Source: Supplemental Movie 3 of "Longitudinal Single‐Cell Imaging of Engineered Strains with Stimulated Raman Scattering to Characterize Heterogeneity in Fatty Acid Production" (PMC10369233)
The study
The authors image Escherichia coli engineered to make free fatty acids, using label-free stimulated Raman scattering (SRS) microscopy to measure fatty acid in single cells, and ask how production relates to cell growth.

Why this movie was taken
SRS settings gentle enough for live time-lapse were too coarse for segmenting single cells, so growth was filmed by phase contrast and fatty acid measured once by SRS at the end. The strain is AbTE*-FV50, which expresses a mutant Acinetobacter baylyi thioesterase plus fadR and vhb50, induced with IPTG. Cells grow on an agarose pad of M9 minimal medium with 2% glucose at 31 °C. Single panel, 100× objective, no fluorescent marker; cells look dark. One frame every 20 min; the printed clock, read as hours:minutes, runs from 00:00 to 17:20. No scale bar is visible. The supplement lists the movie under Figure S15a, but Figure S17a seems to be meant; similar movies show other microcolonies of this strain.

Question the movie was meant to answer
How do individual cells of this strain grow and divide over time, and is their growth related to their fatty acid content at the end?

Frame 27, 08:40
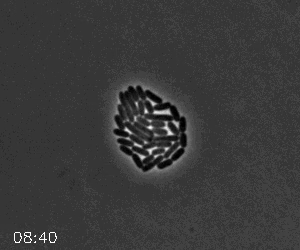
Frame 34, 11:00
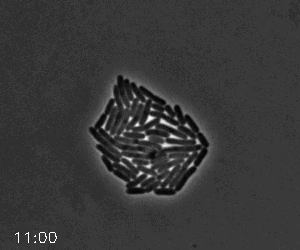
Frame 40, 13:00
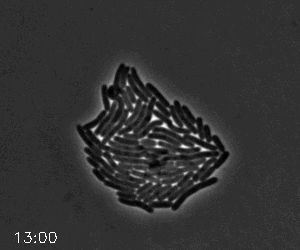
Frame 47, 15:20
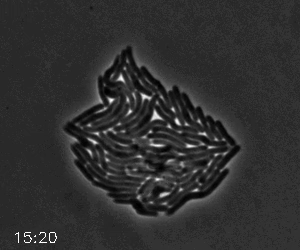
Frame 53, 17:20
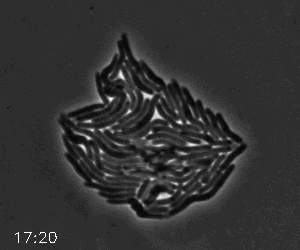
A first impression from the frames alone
Cells become longer while the colony slows down. Seen: at 08:40 most rods are short. From about 13:00 many rods are clearly longer with no visible septum, while outline expansion falls from about twofold per 140 min to about 1.1-fold per 2 h. Established: slower-growing E. coli under poorer nutrition are usually shorter, so long cells during slowing is the reverse of the usual trend. Inference: division is held back more than elongation, for example by envelope or membrane-precursor stress from thioesterase activity, an SOS block, or mechanical load. Septa hidden in phase contrast could exaggerate the effect.

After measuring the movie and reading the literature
Fatty-acid-making bacteria lengthen as colony growth slows
From about 8-10 hours on the pad, these engineered E. coli divide rarely but keep elongating, so that 15 of 16 late cells measured in this movie were longer than every early cell measured; the paper's own length plots show the rise but the text I read does not discuss it, and its cause is untested.

The cause of this effect is untested: no pad control for the strain or inducer was filmed in phase contrast, and no division or membrane marker was used. What can be said is that the cells do lengthen.

In the main movie, 15 of 16 cells traced at 16:20 are longer than every one of 26 traced at 08:40; the median rises from 15.6 to 30.3 px, with 19.7 px at 11:00. Over the last two hours the outline grows only 1.13-fold. The reader's figures are therefore right. The late sample is small and mostly peripheral, and was traced by hand without blinding. Automatic segmentations were unusable and did not independently show the doubling. Cells also seem to thin, so volume rises less than length. In this colony the rise starts while area growth is still near 0.3 per hour. In S4 outline growth falls earlier, so I do not claim a general order.

The effect repeats. In S4, where cells are well separated, 38 of 38 late cells exceed the longest early cell, none shows an internal gap, and one followed cell triples in length without constricting. Others there still divide until about frame 34. S2 agrees by eye. Hidden septa are thus unlikely, though 2 of 16 late traces in the main movie could contain one.

The finding is largely in the paper already. Fig S17c plots lengths for this colony, with sawteeth to about 8 h and then sustained climbs; S17d and Fig 5c repeat it. The plots also show what my traces lack: a minority of cells that stay near 1-2 um. The text uses the curves only to compare high and low producers. High producers lie at both extremes, so length is not clearly tied to product.

That division falls more than elongation is well supported by these plots; I did not count divisions. The claimed reversal of the usual trend is half right: it holds for nutrient limitation, but useless-protein expression makes slow cells larger. Filamentation is a known symptom of engineered strains, and evidence on fatty acid synthesis inhibition points both ways. Fig 1d shows short wild-type and longer AbTE* cells, apparently from liquid culture. It favours a strain effect, but it is one uncounted field each and lacks FV50. Fig S16 on bulk growth was not opened.

Conclusion: mild filamentation in three of three colonies of one strain, already plotted, of a known kind. Uninduced, empty-vector and dead-enzyme controls on the same pad, with an FtsZ marker and membrane dye, would decide the cause.

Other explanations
1. Hidden septa. Against: in S4, constrictions are clear early and 0 of 38 late cells show a gap. A closed septum without a gap needs a membrane dye, not available. In the main movie 2 of 16 could have one. 0.1 as main cause.
2. Mechanical load. For: dense, buckling main colony. Against: loosely packed S4 rim cells lengthen too; AbTE* long in Fig 1d. 0.1.
3. Generic pad effect (depletion, antibiotic, illumination) equal in wild type. For: no pad control; thinning suits limitation. Against: starvation usually shortens E. coli (established); Fig 1d wild type short. 0.25.
4. Expression burden rather than product. Useless LacZ enlarges slow cells; filamentation is a reviewed symptom. 0.35; overlaps with the best reading.
5. SOS or another specific division block. No reporter; 0.15.
6. Trace selection favouring long cells. Against: the paper's tracking shows the same rise, but it also shows short cells that my late sample lacks, so my late median may be somewhat high.
These overlap and do not sum to one.

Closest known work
Nearest: PMC10369233 (source, opened): the same cells with lengths already plotted; left over is only the explicit statement that division becomes rare while elongation continues, and its timing against outline growth.
PMC10981312 (opened, passages): filamentation as a common symptom of engineered E. coli. Same kind; not this enzyme or a pad time course.
PMC4631207 (opened, passages): useless-protein expression makes slow cells larger. Same sign; liquid, exponential, LacZ, volume.
PMC5825171 (opened, passages): partial fatty acid synthesis inhibition modestly enlarges cells and impairs late division proteins, but it also says synthesis defects reduce length and width; conflicting sign.
PMC4208374 (opened, word search only, no match on length).
PMC3549993, PMC3524773, PMC11237625 (search abstracts only): thioesterase strains and altered fatty acid synthesis; the openings seen do not report this lengthening.

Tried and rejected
Automatic lengths by Hessian ridge, local threshold and septum-split watershed: outlines merged touching cells or cut cells at granules, so not used; the merging step gave no output. Movie S1 as wild-type control: cells unresolved. Movies S5 and S6 (droplets) not opened. Division counting and lineage tracking were not done. Mechanical load was judged unlikely, not excluded.

